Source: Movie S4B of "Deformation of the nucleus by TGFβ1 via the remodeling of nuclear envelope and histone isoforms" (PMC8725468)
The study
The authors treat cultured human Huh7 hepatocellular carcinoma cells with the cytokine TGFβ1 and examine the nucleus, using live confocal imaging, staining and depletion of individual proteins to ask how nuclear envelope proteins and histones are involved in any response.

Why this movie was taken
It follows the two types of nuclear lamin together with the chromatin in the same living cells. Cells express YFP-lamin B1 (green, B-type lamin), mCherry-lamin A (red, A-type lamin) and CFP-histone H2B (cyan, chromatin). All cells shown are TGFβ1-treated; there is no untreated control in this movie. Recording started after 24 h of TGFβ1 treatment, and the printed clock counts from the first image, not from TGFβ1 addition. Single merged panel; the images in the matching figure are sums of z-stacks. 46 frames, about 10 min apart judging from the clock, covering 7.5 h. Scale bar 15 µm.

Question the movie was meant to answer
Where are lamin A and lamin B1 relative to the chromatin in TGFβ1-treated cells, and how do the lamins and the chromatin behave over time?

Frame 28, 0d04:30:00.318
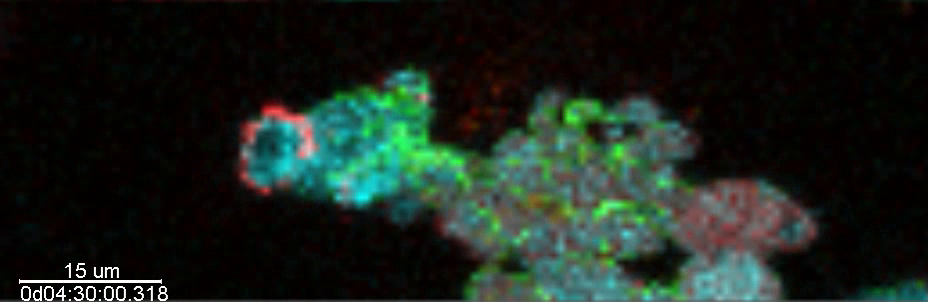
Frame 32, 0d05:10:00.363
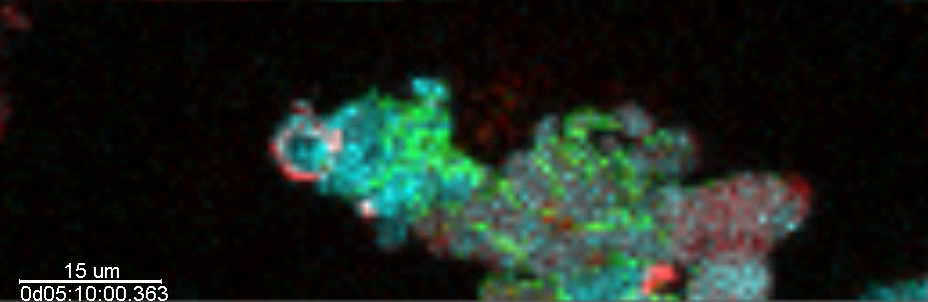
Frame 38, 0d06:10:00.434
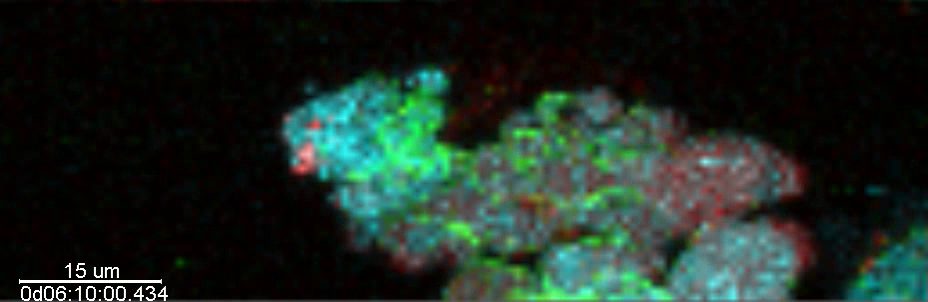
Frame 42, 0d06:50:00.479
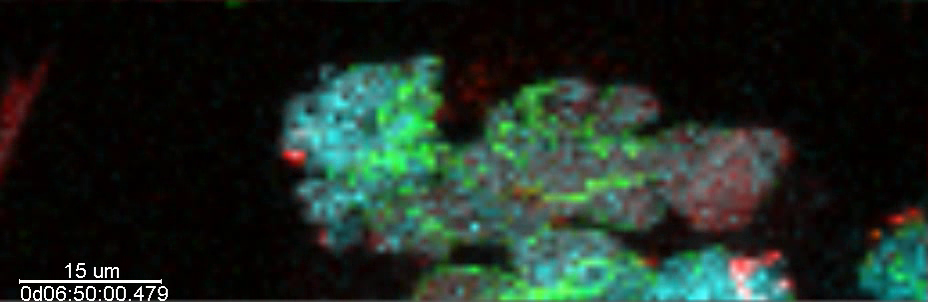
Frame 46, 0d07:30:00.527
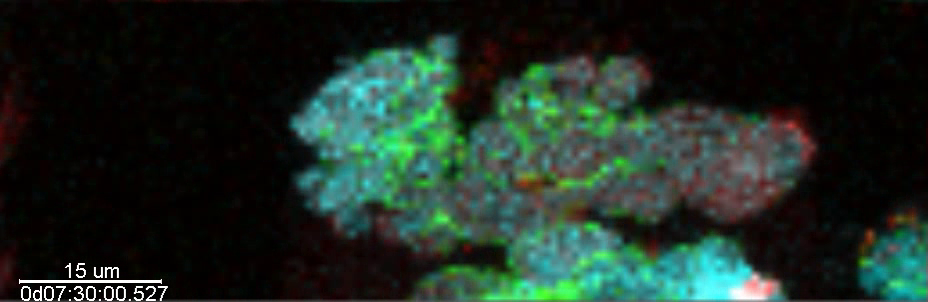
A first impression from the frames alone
Lamin A may redistribute between compartments: the far bud enriches after the round lobe empties and fades as it refills. Seen: the round lobe loses diffuse lamin A at about 3 h 50 min. From about 4 h the far bud becomes distinctly more lamin A-rich than before and stays so through about 6 h 10 min. While the round lobe refills (about 5 h 20 min to 7 h 30 min), the far bud drifts back toward a more balanced lamin A/H2B mix. Inference: if both compartments share one cytoplasm, as in a binucleate cell or a tightly constricted nucleus, the intact side could import lamin A spilled by the ruptured side and later compete for it. Rupture in one nucleus would then change the lamina of its partner, and could prime it to bleb. Bud swelling, changing thickness and display scaling are the main alternatives. The link rests on timing alone in one pair.

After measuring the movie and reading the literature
Unburst nuclear bud brightens after neighbour lobe bursts
In one event in one pair of joined nuclear lobes, the far bud of the unburst side gained the scaffold protein lamin A over the hour after the other lobe burst and spilled it; whether the spilled lamin A is what entered the bud is untested, and the same gain was not clearly seen in four other ruptures.

The deciding tests, photoconverting one lobe, marking the plasma membrane and measuring raw z-stacks, cannot be run on this movie. The gain described here was clear in 1 of 5 ruptures examined; one was equivocal and three, in Movies S3 and S5A/B, showed none.

What is seen: two lobed nuclear masses lie joined by a neck. At about 3 h 40-50 min the left one ruptures and its diffuse lamin A falls from 80 to 25 grey levels. Over the next hour the far bud on the right gains 53% in lamin A (67.5 to 103.5) while H2B in the same pixels rises 10%. The larger mass gains only 10%, which merely restores its core to its starting level. A touching nucleus stays flat, so exposure, bleaching and display scaling do not explain the bud.

What is inferred: that spilled lamin A crossed a shared cytoplasm and entered the bud. Dim lamin A haze appears above the mass and, one frame later, beside the bud, then decays while the bud brightens. Haze also rose slightly beside the left lobe when the right side ruptured at 0 h 50 min. This favours shared cytoplasm but does not prove it: the neck region was brightening before the rupture, it also rose after a neighbouring nucleus lost lamin A, and the region above the mass did not respond to the earlier event.

What speaks against the reading: the right side had itself emptied at 0 h 50 min and refilled, so the baseline is a four-frame plateau, and the bud's first step coincides with the very start of the left loss. Continued reloading of the bud, or movement from the mass into a lamin B1-poor bud, remain serious rivals. The late 'competition' is not supported: as the left lobe refills, bud density falls, but its area grows and its summed lamin A does not decline, which looks like spreading. In Movie S3 the unruptured lobes lose lamin A, perhaps because those lobes are connected.

The source paper reports leak and re-integration in the ruptured nucleus, but Fig. 3E crops its later times to the left lobe, so the partner is not shown. The other papers opened describe mobile A-type lamins moving to ruptures within one nucleus. Nine searches found no account of an intact partner's gain. What is left as new is one well-measured rise in one bud, with cause and route untested.

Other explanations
1. The bud was still reloading after its own f6 loss, or dissolving rim clusters fed it: about 25%. For: refilling and cluster loss just precede the rise; the bud's first step is at f23; the mass only regains its f1-5 core level. Against: plateau at f19-22 (64-70); mass plus bud exceeds its f1-5 sum (2548-2665 versus 2797-2920, a check, with a larger bud).
2. Lamin A moved within the right nucleus from mass to bud: about 15%. Against as sole cause: the mass does not fall. A lamin B1-poor bud may load preferentially; S4A shows it red and poor in green by eye.
3. Thickness, focus, bleaching or display scaling: about 5% for the rise (flat H2B, flat neighbour and far background). For the late fade, spreading is favoured (about 70%); a new lamin A cap at the bud tip from f39-40 is another possible sink.
4. Other, including two overlapping cells and coincidence: about 5%. There is no membrane marker, so one versus two cells is itself undecided.

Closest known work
Nearest opened: PMC8725468 (source) reports rupture, leak into cytoplasm and re-integration of lamin A in the same nucleus. What is left as new is only the rise in an unruptured compartment beside a ruptured one, in one event.
PMC8909658 (passages opened): mobile nucleoplasmic A-type lamins go to laser ruptures; same mobile pool, but within one nucleus.
PMC9617480 (passages opened): lamin C, and modestly lamin A, gather at ruptures and an NLS reporter leaks; no partner nucleus in the passages read.
PMC4962089 and PMC11645434 (search openings only): repetitive rupture with a shuttling reporter; lamin A slower than lamin C at ruptures.
Nine searches found no opening that describes uptake by an intact partner; full texts were mostly not read, so absence is weak evidence.

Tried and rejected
Reverse event (f6): left whole-region median rose 71 to 80 by f10, but the core was flat (94.8 to 95.8) while H2B fell (110.8 to 104.2); equivocal, not counted.
S3 and S5A/B as replication: no gain in the unruptured lobes; counted against. S3 lower-left ROI left the nucleus at f77-79; ignored.
Bottom-middle nucleus as control: its red drifts (89, 74, 52) at the frame edge; rejected.
First bud ROI took in an upper lobe and clusters; redone bud-only.
Conserved total: summed red falls after rupture; dilute signal and cropping make it untestable.
Haze as proof of one cell: withdrawn to 'favours', because the neck box rises before the rupture and after the neighbour's event.
Far right box rises to 5.6-6.3 at f33-35 as another cell nears; outside the test window.
My first draft gave 65% for uptake and 0.5 for the novel case; both lowered on the 1-of-5 count.

